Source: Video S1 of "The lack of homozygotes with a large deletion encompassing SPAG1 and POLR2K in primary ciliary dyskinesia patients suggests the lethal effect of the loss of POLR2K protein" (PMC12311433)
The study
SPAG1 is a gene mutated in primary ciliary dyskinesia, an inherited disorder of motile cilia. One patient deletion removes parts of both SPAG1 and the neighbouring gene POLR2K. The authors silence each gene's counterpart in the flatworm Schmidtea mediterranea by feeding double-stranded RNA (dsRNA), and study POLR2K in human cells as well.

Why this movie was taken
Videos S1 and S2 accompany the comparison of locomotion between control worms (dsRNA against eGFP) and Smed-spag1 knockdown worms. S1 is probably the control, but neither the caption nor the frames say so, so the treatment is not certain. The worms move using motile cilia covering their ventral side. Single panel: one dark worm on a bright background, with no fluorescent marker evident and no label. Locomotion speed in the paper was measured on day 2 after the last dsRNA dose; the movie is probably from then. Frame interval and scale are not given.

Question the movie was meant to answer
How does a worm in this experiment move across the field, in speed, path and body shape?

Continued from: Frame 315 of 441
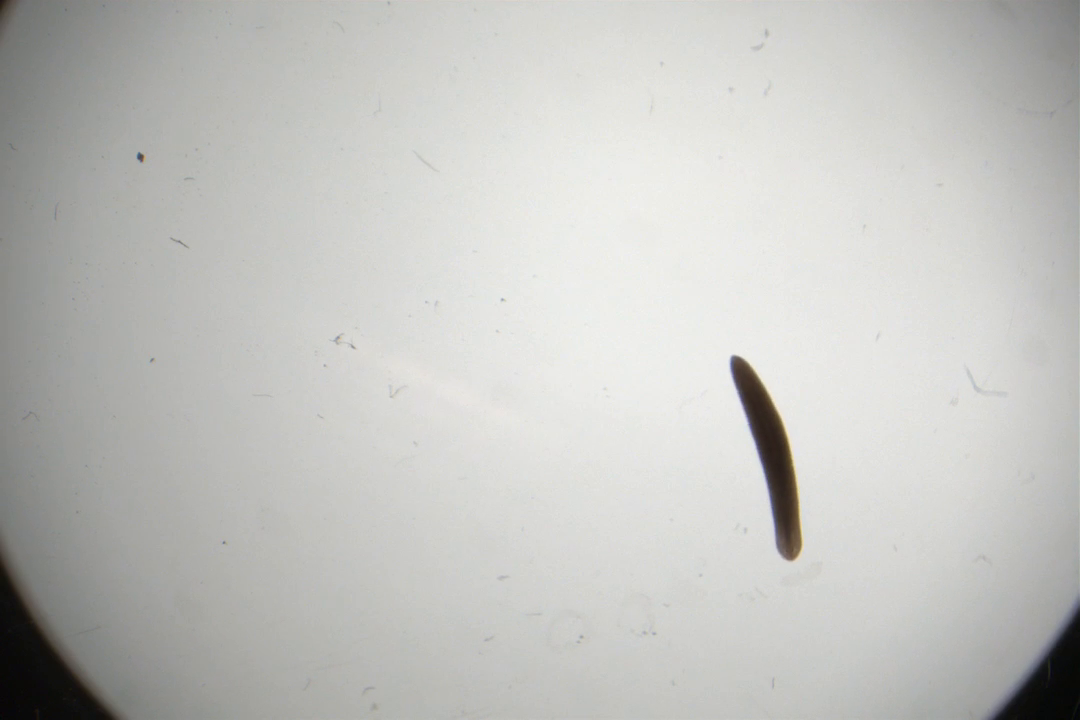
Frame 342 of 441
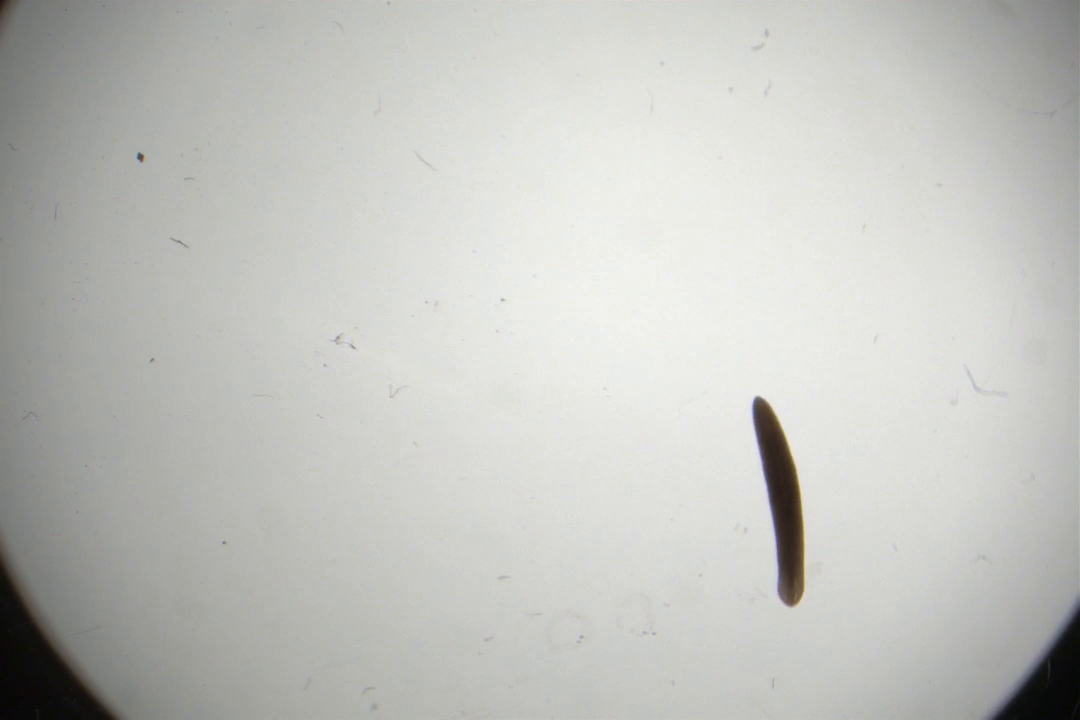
The planarian's head now turns only slightly while the trunk and tail still swing round behind it, so the easing of the bend suggested in the last note has continued. The front looks straighter and the remaining curve lies mostly in the middle of the body. The head's course shifts by only about 5 degrees, far less than when the turn was tightest, but the tail's course stays more than 20 degrees off it and the axis rotates about 6 degrees more. The longitudinal muscle on the concave flank is probably relaxing from the front, leaving the rear to follow the arc already travelled.

Propulsion is unaffected by this change of posture: head and tail each advance by a little over a fifth of a body length at the usual pace, with length unchanged within measurement error and no constriction travelling along the trunk. That again fits ciliary thrust with muscle used for steering.

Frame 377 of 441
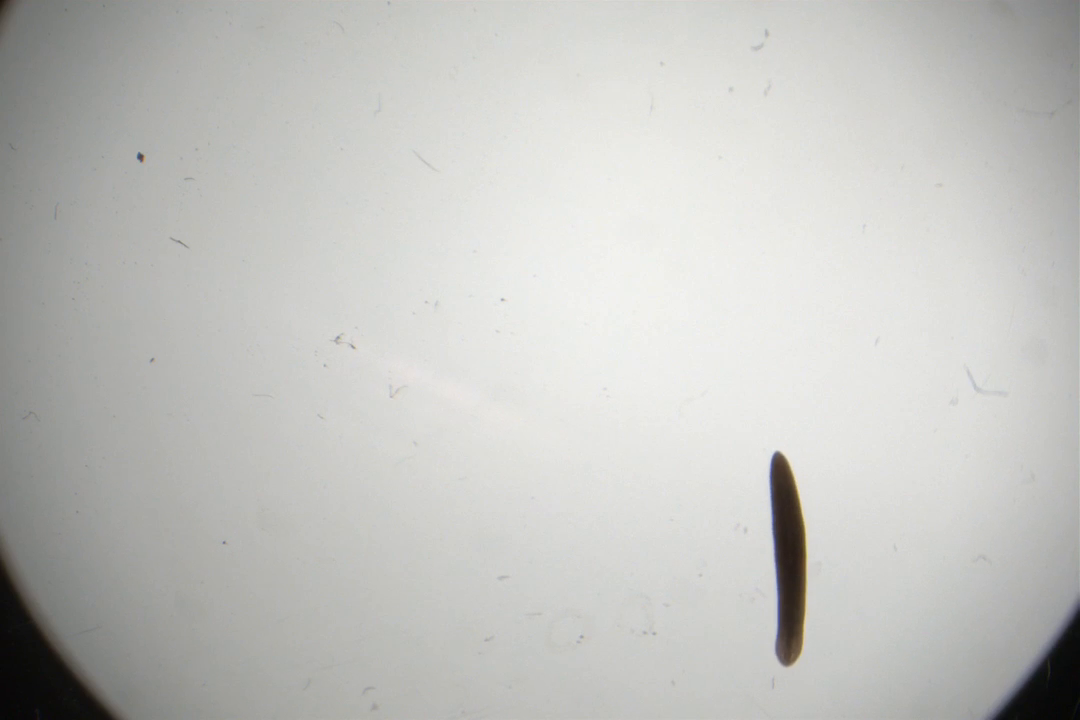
The planarian continues to unbend, and its rear swings into line behind a head that still drifts slightly toward the concave flank. The remaining bow is shallow and now spread almost evenly along the body, so the longitudinal muscle on that flank is probably keeping a little extra tone throughout, without a sharp neck bend. The axis rotates another 6 degrees or so, while the head's course changes by about 5 degrees. The tail's course is now only about 20 degrees off the head's, as the rear passes over the ground where the head had made its sharpest turn. This supports the idea that the front leads the turn and the trunk follows.

This unbending does not disturb the glide. Head and tail each advance by a little over a quarter of a body length at about the earlier average rate, with length unchanged within measurement error and no travelling constriction, again as expected of ciliary thrust.

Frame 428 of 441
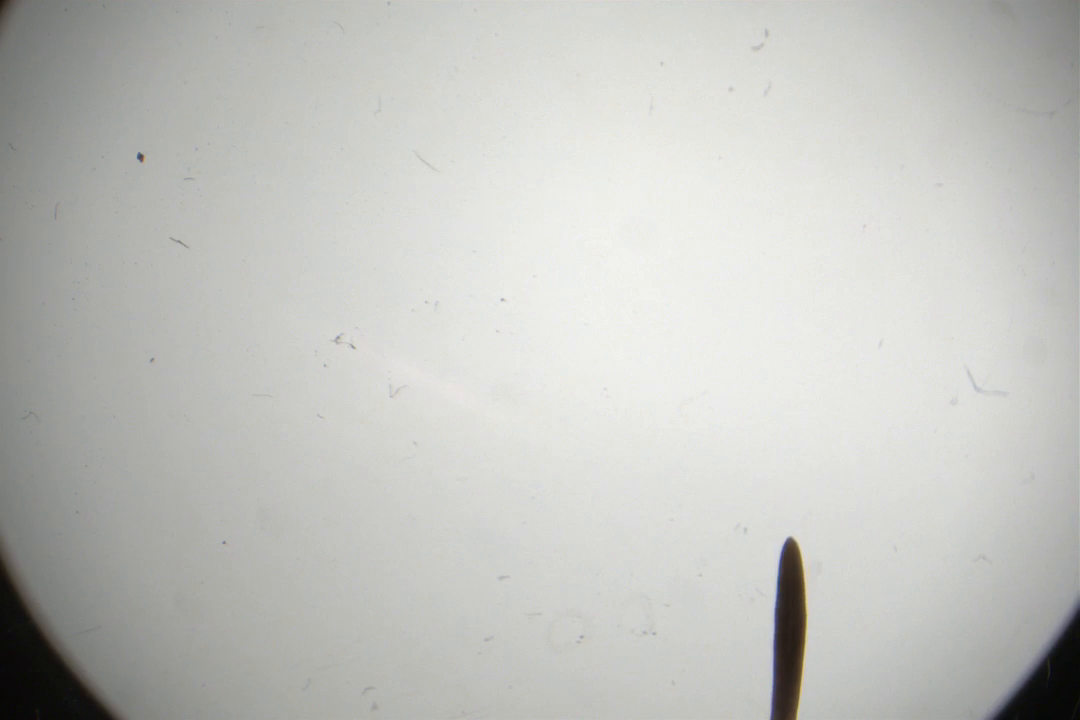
The planarian carries its steady glide out of view, with its rear falling further into line behind the head. Over about the first 34 frames, head and tail advance together at constant length, again fitting ciliary thrust. The tail's course is now only about 15 degrees off the head's, down from 20, and the body axis rotates about 4 degrees more. A shallow bow persists and the head drifts slightly toward the concave flank, so the longitudinal muscle on that side probably keeps a little extra tone.

The head leaves the field at frame 412, and the tail goes on advancing by its usual amount with each fresh exposure. The visible trunk neither widens nor pinches, so nothing suggests that muscle is pulling up the rear.

Up to here the worm has followed a smooth curve without visible inching. That supports functional cilia and fits a control worm, but without time and distance scales it cannot confirm normal speed or the treatment.

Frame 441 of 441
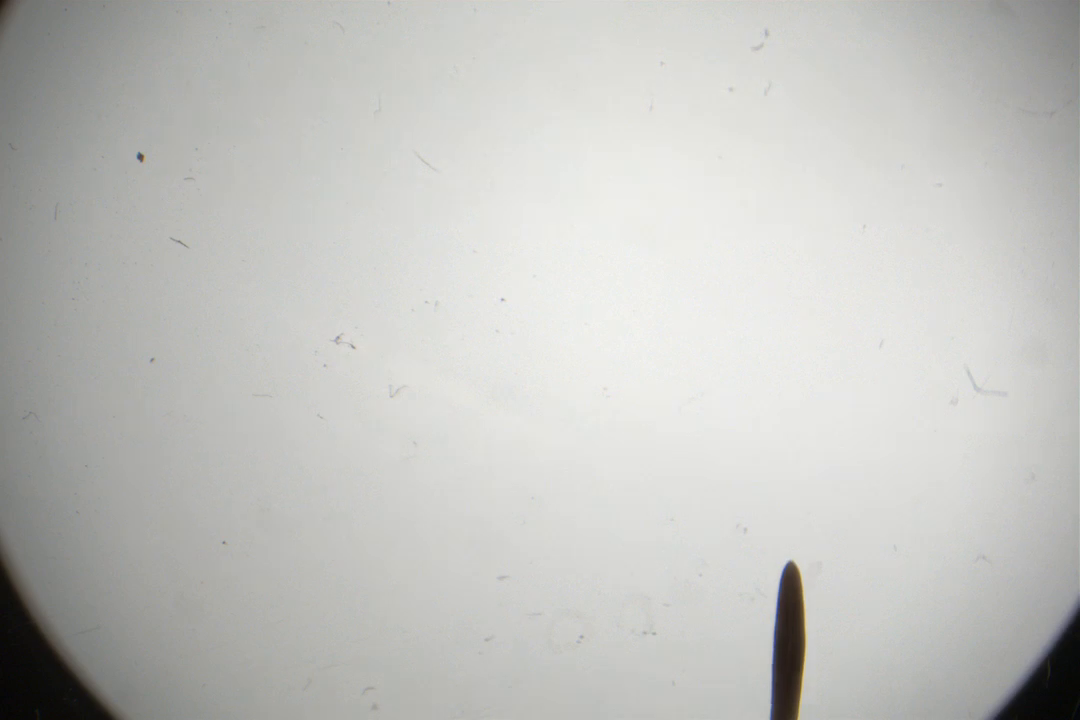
The planarian's rear keeps gliding out of the field at an even pace, as expected if ventral cilia are still pushing near the tail. The tail tip advances by about four-fifths of the body's width, in two similar steps, with no halt, widening or pinching. With the head out of view, body length can no longer be checked. The tail runs almost straight along its axis with its slight bow kept, so muscle tone there appears steady.

The movie ends having shown a smooth, curving glide with no visible inching, so this worm's cilia probably retain useful thrust. That fits a control, but a knockdown that only slowed ciliary beating could look similar without calibrated speed. In other planarian work, depleting some basal-body components slows locomotion without causing inching (PMC4799839).

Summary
A planarian glides when motile cilia on its ventral epidermis beat against secreted mucus, while body-wall muscle sets posture and steers. SPAG1, known to help assemble ciliary dynein motors, matters for the first of these.

Here the worm advances head first without visible inching. Its tail covers about 3.5 body lengths by frame 441, at a nearly constant average rate. The apparent halts are not behaviour: the file shows 68 exposures, most held for six or seven frames.

The body axis first swings about 10 degrees one way, until about frame 93. It then turns roughly 54 degrees the other way, most tightly around frames 261 to 315. The head reverses and unbends first. The tail retraces the head's track, about 100 frames later, to within a small fraction of the body's width. The head leaves at frame 412, and the rear follows.

Length rises by about 12% from frame 1 to 139 and another 4% by frame 342, mostly too slowly to see within one interval. Ciliary beating is inferred, not seen.

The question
The movie answers path and body shape clearly, but speed only partly. The worm follows a smooth curve, shown by frames 1, 93, 234, 342 and 406, with an extended, gently bent body and no travelling constrictions. Its tail averages about 0.8% of body length per frame, slightly faster later, but real speed needs the frame interval and scale.

Video S2 shows what the alternative looks like. That worm's length swings by about 11% every 90 frames, bulges start at its head and pass tailward, and it advances only about 0.25% of body length per frame. Here local width fluctuates by under 2%, against 5 to 18% there, and length never cycles. If the two files share a frame rate, as their similar exposure spacing suggests, this worm is about three times faster relative to its length.

The gait therefore favours working cilia and fits an eGFP control. The files do not state the treatments, and Video S3 also shows a smooth glide at about 0.7% of body length per frame, so gliding alone does not identify the control. A knockdown that merely slowed beating could still glide.

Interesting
First, the worm lengthens slowly by about 17% between frames 1 and 342, without a shortening phase. Its width falls only about 5%, so its outline area grows by about a tenth and the body has probably flattened. It may be relaxing after handling or a light-induced contraction. The lengthening is fairly certain, the cause a guess. Tracking midline length, width and thickness after a controlled touch or light step would test it.

Second, the tail follows the head's track almost exactly, both into and out of the turn. Each part of the trunk seems to slide along its own axis and to bend where the head bent. Neck muscle may set the course, with the bend then passed tailward as the worm advances. I am confident of the path but not the mechanism; uneven ciliary thrust, or passive guidance by the mucus track, remains possible. Curvature tracking plus particle imaging of flow beside both flanks could help separate these.

Third, average progress hardly changes as the bend tightens, suggesting thrust and steering are controlled separately. Confidence is moderate, given uneven video timing. High-speed imaging of cilia along the body margin during turns would test whether beating changes independently of bending. Reducing serotonin signalling, reported to be needed for planarian ciliary locomotion, could help, although partial loss of its synthesis enzyme left ciliary locomotion normal (PMC4446096), so a strong reduction would be needed.

